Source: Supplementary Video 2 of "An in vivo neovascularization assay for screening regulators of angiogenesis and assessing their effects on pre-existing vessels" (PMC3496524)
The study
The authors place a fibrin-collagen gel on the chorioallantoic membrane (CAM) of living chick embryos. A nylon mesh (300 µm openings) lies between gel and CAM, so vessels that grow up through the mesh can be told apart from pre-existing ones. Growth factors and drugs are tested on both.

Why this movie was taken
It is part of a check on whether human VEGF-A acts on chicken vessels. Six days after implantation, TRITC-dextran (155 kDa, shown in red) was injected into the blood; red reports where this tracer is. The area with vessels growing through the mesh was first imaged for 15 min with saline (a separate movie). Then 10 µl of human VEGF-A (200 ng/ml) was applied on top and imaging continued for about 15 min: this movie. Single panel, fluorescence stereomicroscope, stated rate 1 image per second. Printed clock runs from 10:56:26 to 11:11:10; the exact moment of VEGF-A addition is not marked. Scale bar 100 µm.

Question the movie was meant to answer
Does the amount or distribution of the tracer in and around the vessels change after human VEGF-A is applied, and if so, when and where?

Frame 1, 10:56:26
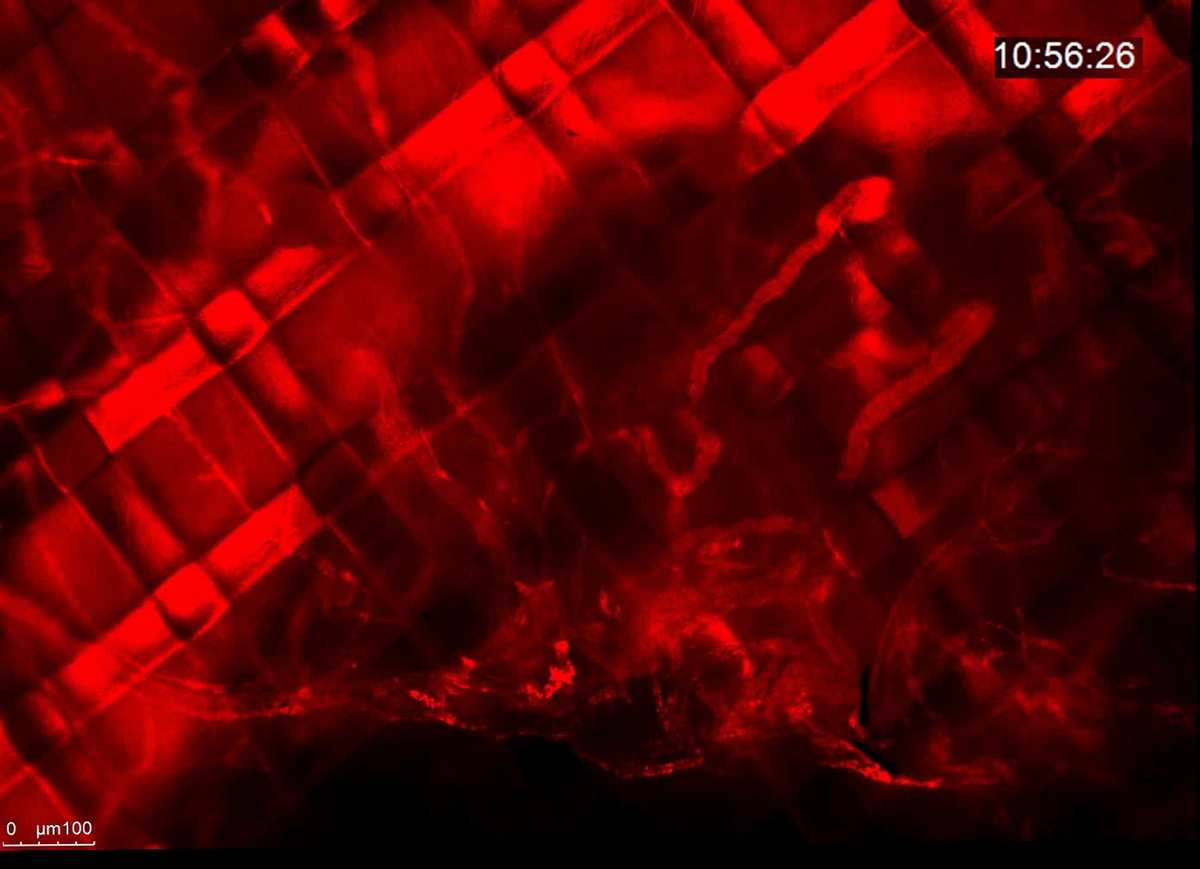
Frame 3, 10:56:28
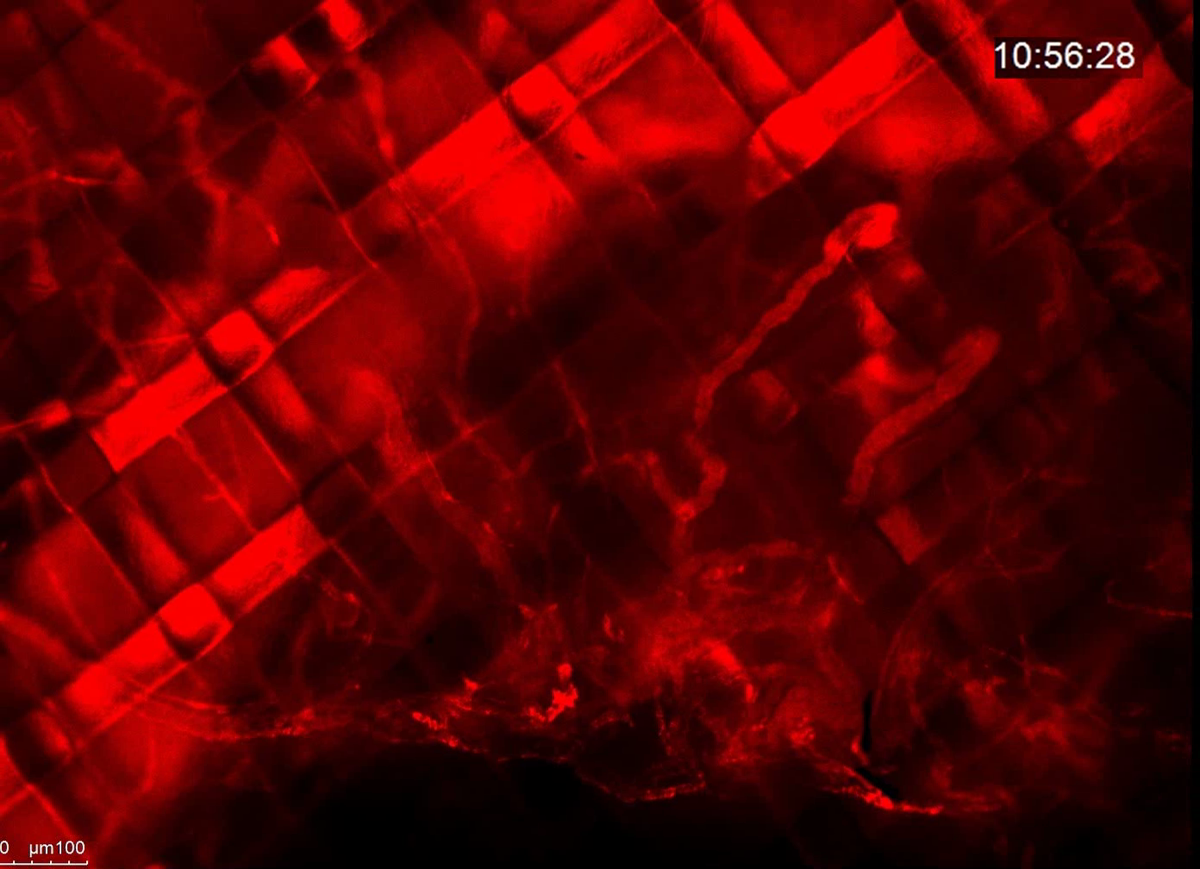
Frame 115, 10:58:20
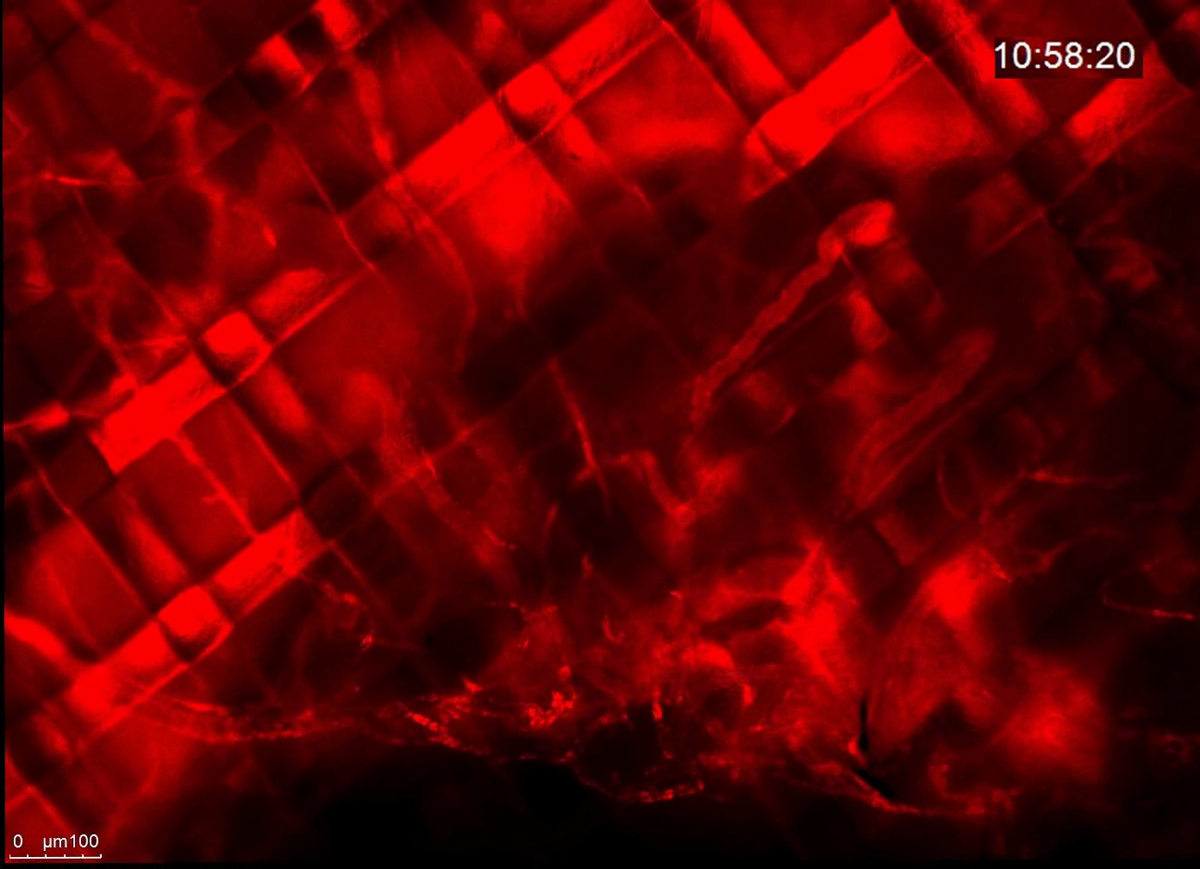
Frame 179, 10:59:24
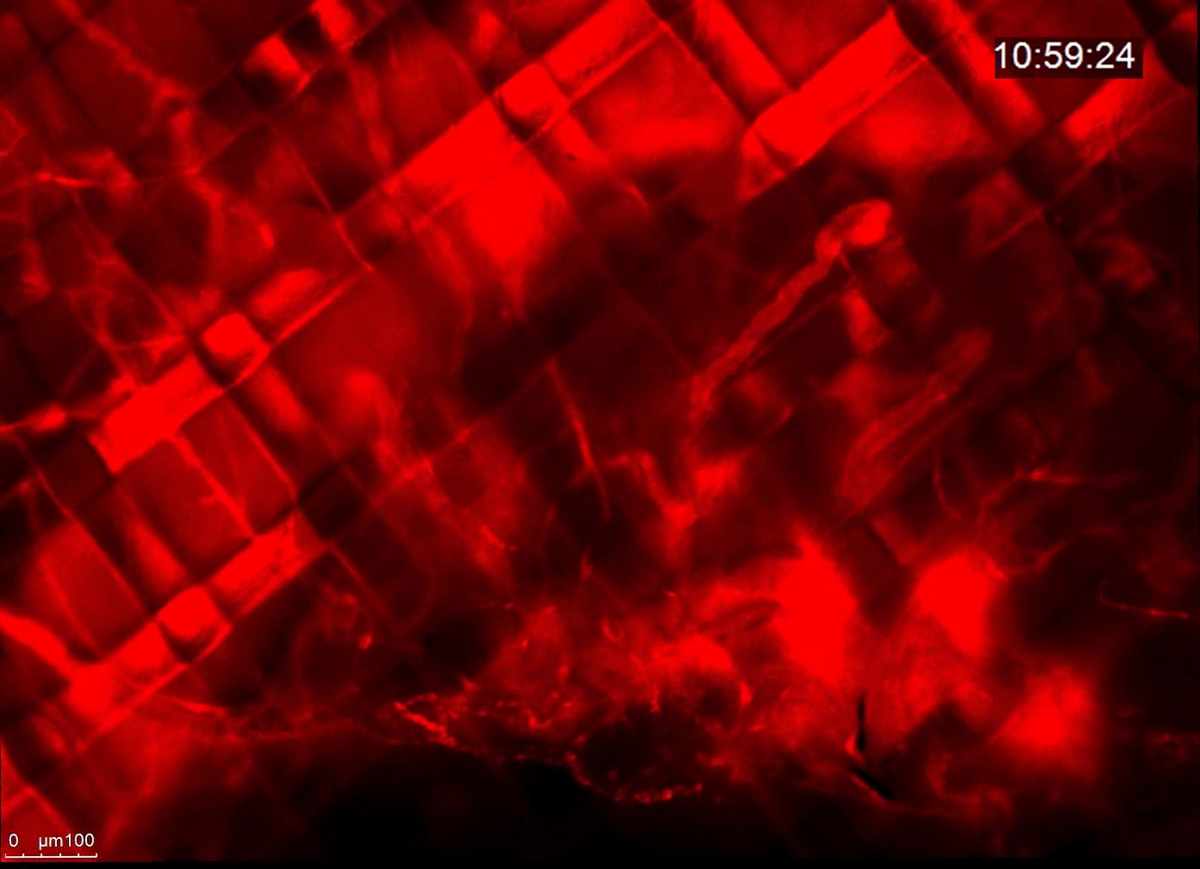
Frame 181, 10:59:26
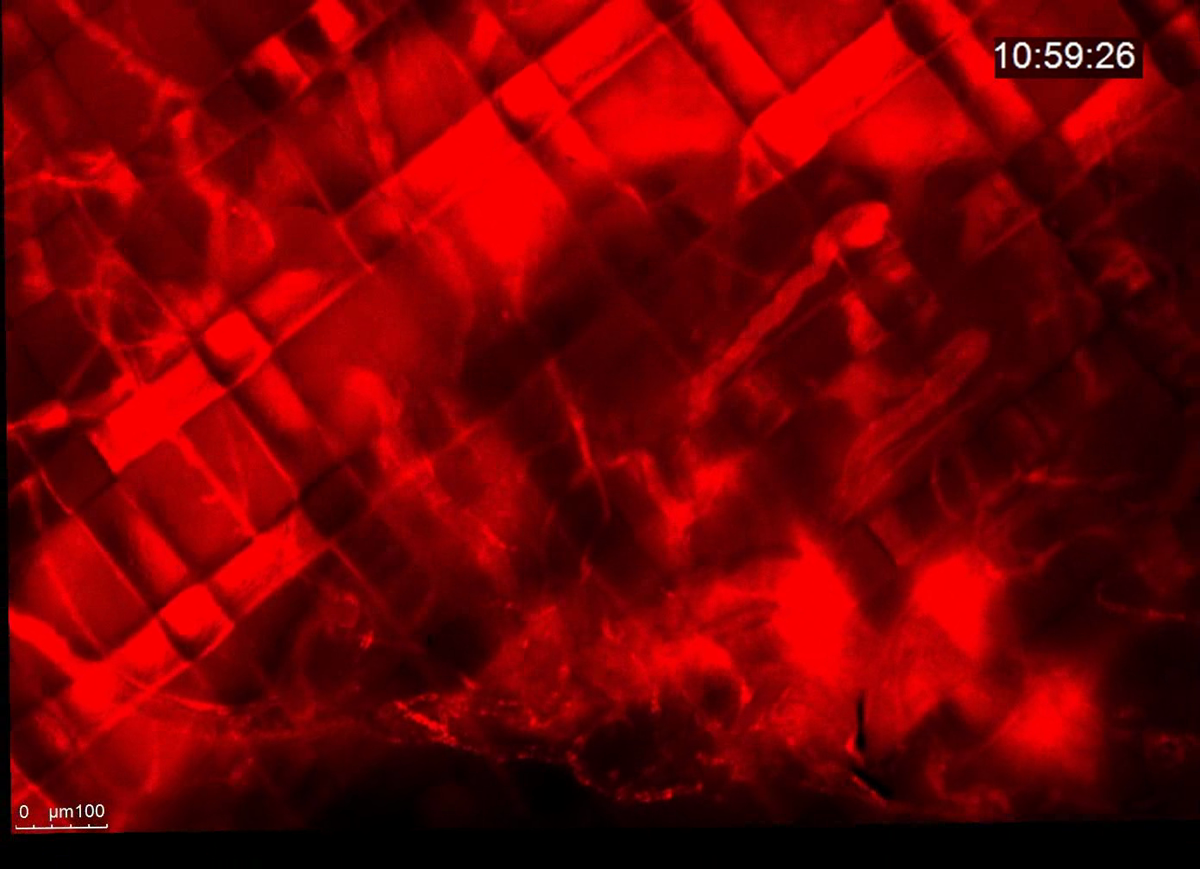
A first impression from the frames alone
Plasma leak starts almost together at a few separate hot spots while neighbouring perfused vessels hold. Seen: at frame 26 there are no clouds. By frame 51 three separate sites are brightening, and by frame 102 all three are strong, while the tortuous vessel's upper stretch stays sharp. The first signal is not round: in the tangle it follows branching lines, and across the slit it is a streak along a curved vessel where fine branches leave it. Known: VEGF-A can open endothelial junctions within minutes in mammalian skin. Inference: human VEGF-A probably acts on susceptible chick segments, perhaps junction-rich branch points or immature vessels, rather than on the whole endothelium. The unmarked addition time and possible disturbance by the drop leave injury open.

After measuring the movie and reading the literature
VEGF leak starts at several sites nearly together
In one chick embryo, soon after the VEGF recording begins, blood tracer appears outside its earlier outline at many spots almost together, most strongly at three, while one connected vessel, far from holding steady, loses part of its bright contents.

What cannot be shown comes first. This is one embryo, VEGF always followed saline, the addition moment is unmarked, and both movies print the same start time. Receptor block, inactive VEGF and confocal depth are missing. So cause and mechanism stay inferred.

The movie shows chick neovessels grown through a mesh and filled with a large red tracer. The first reader saw leak start almost together at three hot spots while neighbouring vessels held.

Near-simultaneous onset is supported, 'three' is not. The named sites pass +10 levels at frames 29, 39 and 43. An unselected search finds 26 sustained foci, the named three among the four strongest, against 0-6 in 12 windows of the saline movie; the strongest reach 119 against 44, and 7 of 26 exceed the control maximum. A less strict search separates the movies poorly (20 foci against 0-19), since focus jumps also brighten spots. Extrapolated starts agree in hand-picked regions but scatter in unselected ones, so I claim the same half-minute, not the same few seconds. Two of the patches merge in the mask by frame 45.

Shape supports wall leak at one site. In the tangle, brightening runs along both sides of a vessel whose lumen is known from the control: at frame 33 the lumen changes by -2, the flanks by +26 and +22; 0 of 300 shifted skeletons match it. At the other two sites this test failed, so fine-vessel filling may contribute there. Preference for branch points was not shown (p 0.05-0.25).

The 'hold' claim is half right: 1 of 2 vessels checked. The tortuous vessel's upper stretch is stable (-3). The wide vessel, which joined the leaking trunk in the saline movie, loses 31-55% of its lit lane at 8 of 8 positions as a dark front moves up it between frames 33 and 57. Later dips overlap with control dips. Plasma loss upstream or switched inflow could explain the front; neither is tested.

The paper plots only field-wide intensity (Fig. 3b) and states increased permeability; Supplementary Fig. 1 is a different experiment. The nearest opened paper, PMC6048163, already shows fast, discrete VEGF leak points with altered flow in mouse skin; PMC3315578 shows VEGF-driven dextran leak in chick. What is left is the site-level picture in this one embryo and the dark front. I call it a new case of a known kind, about 75% likely to be VEGF-induced leak at several segments.

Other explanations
1. Injury, pressure or flow change from the second drop, ~12%. For: ~24 px field shift between f1 and f13-25; the trunk joined to the wide vessel already looks altered at f13; VEGF always second; control drop moment also unmarked, so its first seconds may be missing. Against: saline movie has no comparable sustained foci.
2. One tear feeding all patches, ~5%. Against: similar start at sites roughly 100-200 um apart and many separate foci; diffusion of 155 kDa dextran over that distance should take minutes (general knowledge, not measured). For: bulk flow along the gel could be faster; A and B soon merge.
3. Filling of fine vessels as sole cause, ~5%; as contributor at B and C quite possible, since the flank test failed there.
4. Focus, drift or gain, <3% for the strong sites; likely contributes to weaker foci, because focus jumps in the control also give up to 19 non-sustained foci.
5. Mesh threads or the dark wide vessel splitting one cloud: plausible for the A/B gap, which rises late (+10 at f99).

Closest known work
PMC6048163 (opened), nearest: mouse ear, VEGFA164 causes leak at discrete points of venules and capillaries after a reproducible lag of <2 min, with slower red-cell flow. Same: fast, focal, near-synchronous leak with altered flow. Differs: mammal, mature skin vessels, injected dose.
PMC3315578 (opened): chick CAM, human VEGF raises dextran leak within minutes, regionally uneven in tumour grafts. Same: chick, human VEGF, 158 kDa dextran. Differs: tumour regions, no second-scale site map in the passages read.
PMC3496524 (source, opened): field-wide leak only.
PMC4814575 (abstract seen in search only): VEGFR2 Y949 and junctions in mouse.
Left as new: the site-level time course in chick neovessels in one embryo, and the dark front in the connected vessel.

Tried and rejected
First registration did not finish, redone. Ridge test failed on array shape, redone; negative in B and C. Branch-point preference rejected. Extrapolated onset from hand-picked regions looked tight (f13-18) but is not robust in unselected foci (f-21 to f120), so a 5-second synchrony is no longer claimed. Non-sustained foci counts separate VEGF from saline poorly; the sustained test does better. Onset-distance map is affected by whole-field jumps. Regular pulsing of the wide vessel considered and dropped: few dips, control overlap. Flow speed not claimed: later lag correlations weak (r 0.24-0.49).

